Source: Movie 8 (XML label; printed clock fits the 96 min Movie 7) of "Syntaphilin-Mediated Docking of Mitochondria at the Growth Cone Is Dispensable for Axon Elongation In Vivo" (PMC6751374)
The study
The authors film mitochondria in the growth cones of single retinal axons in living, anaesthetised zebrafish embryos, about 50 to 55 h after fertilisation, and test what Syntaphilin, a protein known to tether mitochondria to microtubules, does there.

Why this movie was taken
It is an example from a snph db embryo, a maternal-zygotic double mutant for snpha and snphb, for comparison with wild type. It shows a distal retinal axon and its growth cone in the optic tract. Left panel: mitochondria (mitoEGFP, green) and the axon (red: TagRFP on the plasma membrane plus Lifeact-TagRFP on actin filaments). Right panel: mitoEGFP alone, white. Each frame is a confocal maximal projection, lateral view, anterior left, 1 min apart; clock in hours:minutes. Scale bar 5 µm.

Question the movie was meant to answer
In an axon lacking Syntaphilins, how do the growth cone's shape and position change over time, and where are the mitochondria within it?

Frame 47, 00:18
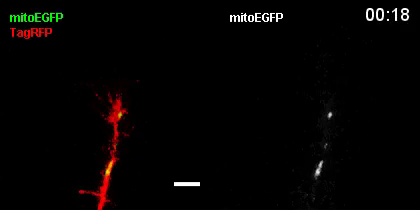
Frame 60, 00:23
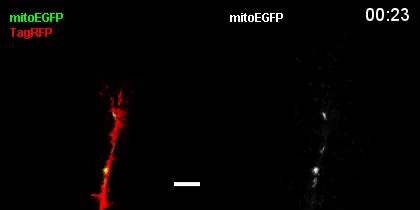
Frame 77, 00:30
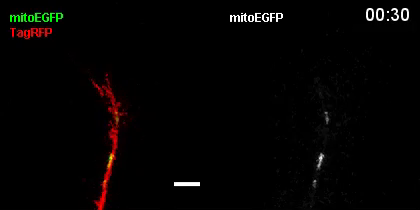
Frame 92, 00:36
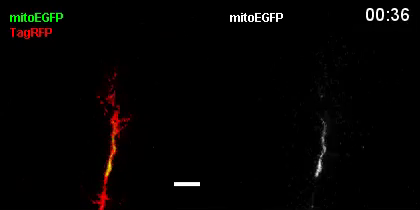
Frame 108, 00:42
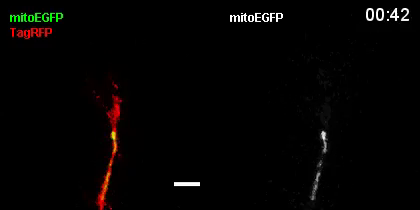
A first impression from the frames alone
Mitochondrial front stays nearly fixed in the tissue while the tip extends, leaving a lengthening mitochondria-poor segment. By eye from the scale bar, the leading mitochondrion sits about 4 µm behind the dense tip at 00:18 and about 9 µm behind at 00:38 and 00:58. At 01:35 the gap is roughly 17 µm along the anterior protrusion. Measured against the field, the front lies at almost the same level at 00:13, 00:29, 00:48 and 01:35. Its forward excursions, as at 01:04 and 01:23, are each followed by return. The late turning point lies near the bend where the leading process leans anteriorly. So even without Syntaphilin, motile mitochondria behave as if they meet a soft boundary. Inferred causes include few stable microtubules beyond the bend, actin obstruction, or local calcium or ATP signals stopping the motors. The notes describe separate halts but not this fixed boundary across the whole movie.

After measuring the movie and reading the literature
Mitochondria trail the advancing nerve tip, as published
In this one Syntaphilin-less fish nerve fibre the mitochondria trail the growing tip, but their front shifts forward and back by several micrometres instead of holding a fixed line, three of four gaps close again, and the source paper already reports the lag.

What cannot be tested comes first. These movies label no microtubules, calcium or ATP, and hold no stable tissue landmark; frames were aligned with StackReg. So neither the cause of any stop nor 'fixed in the tissue' can be decided, and the film ends with the last gap still open.

A growth cone advances by pushing out membrane and then filling it with microtubules and organelles, so mitochondria should trail. In this one mutant axon they do. The dense tip is 2.5 µm ahead of the leading mitochondria at 00:18 and 17.1 µm ahead in the final frame. A fixed front is not seen. After the first ten minutes its median level moves from 18 to 14.7, 18.5, 20.8 and 17.3 µm; the matching times named by the first reader skip the dip and the plateau. The gap does not lengthen steadily either: 0.2 µm/h until 01:31 (p=0.79). Three of four gap excursions close (two of three using the faint tip); the fourth starts near 01:27. Including those minutes, the faint-tip gap does grow (2.2 µm/h, p=0.025).

Several results go against a simple lag-and-catch-up reading. Once slow trends are removed, front and tip do not move together (rho 0.15, p=0.21). The front holds near 20-22 µm for most of half an hour. And the bend matters more than I first judged: the front is past the farthest-right point in 36 of 36 frames, but at the point of sharpest bending it is within 2 µm in 16 of 21 frames from 01:15 at medium smoothing (20 of 21 light, 8 of 21 heavy), against 3 of 15 just before. This is suggestive only. Bleaching of the red channel could also shorten late gaps.

In the other movies, lag excursions occur in all four growing axons, and 9 of 9 close; in each, the front gains at least as much ground as the tip. The pausing wild type closes 1 of 2. The bend was not measured there.

The source paper states that extension 'was not accompanied with a forward advance of mitochondria', plots distances in Figs 2E and 7D', shows catch-up in Fig. 3 and the mutant lag in Fig. 8. Fig. 4A's wild-type kymograph shows mitochondria keeping up. It suggests that they gather where stable microtubules end. In Drosophila, docked mitochondria advance with the cone.

I keep the published lag as the reading, about 80%. What is left as new is small: in one axon, late, the front may stop where the process bends. That needs more axons and a microtubule label.

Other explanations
1) Soft boundary near the bend late in the film, such as the end of stable microtubules (about 0.15): for, front within 2 µm of the sharpest bend in 16 of 21 frames from 01:15 on at medium smoothing, both having dropped back after 01:30; against, 5 of 21 frames not, 3 of 15 within 2 µm at 01:00-01:14, smoothing dependence, no correlation. A line fixed over the whole film is excluded for this axon in the aligned frames: medians range 14.7-20.8 µm after 00:10. 2) Registration: StackReg in a field with almost only the axon labelled could pin it, so 'fixed in the tissue' cannot be tested; the shaft-shape drift estimate (at most 6 px, mostly 4 px or less) is weak. The gap is relative and unaffected. 3) Detection: shaft red falls from 234 to about 100, biasing fixed thresholds towards a shorter late dense gap, so a real late growth could be understated; dim mitochondria ahead may be missed. 4) Syntaphilin loss lengthening the lag: db larger when pausing, not significantly when advancing; not testable from one axon.

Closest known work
PMC6751374 (opened, the source) is nearest: same genotype, same lag, same suggested microtubule explanation. Left over: front trace in this axon and its late nearness to the bend. PMC3823856 (opened at passages): in Drosophila, docked mitochondria move forward with growth cones; differs in asking whether the central domain moves. PMC5544698 (abstract only): bulk forward movement of microtubules and docked mitochondria in chick and Aplysia. Morris and Hollenbeck 1993 is cited by the source; not opened.

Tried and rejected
My first draft said the bend was excluded as the turning point; that rested on the farthest-right point and is withdrawn after checks. My first draft also leaned on raw tip-front correlation (0.56); detrended it vanishes. Thresholds 20/55/90 (front) and 40/90 (tip): occasional jumps, same band. Steady gap growth before 01:31: none. Neighbour axon as landmark: too intermittent. Shaft-shape drift: inconclusive. Other-movie slopes differ by threshold: in Movie 2 the front clipped at the label in a check, and in Movie 5 the dim red tip is lost late, so net gains there are approximate. In Movie 4 filopodia probably inflate the tip, hence its long open gap. File names follow content, not listed captions: s04 = Movie 4, s05 = 2, s06 = 5, s07 = 3, s09 = 8.

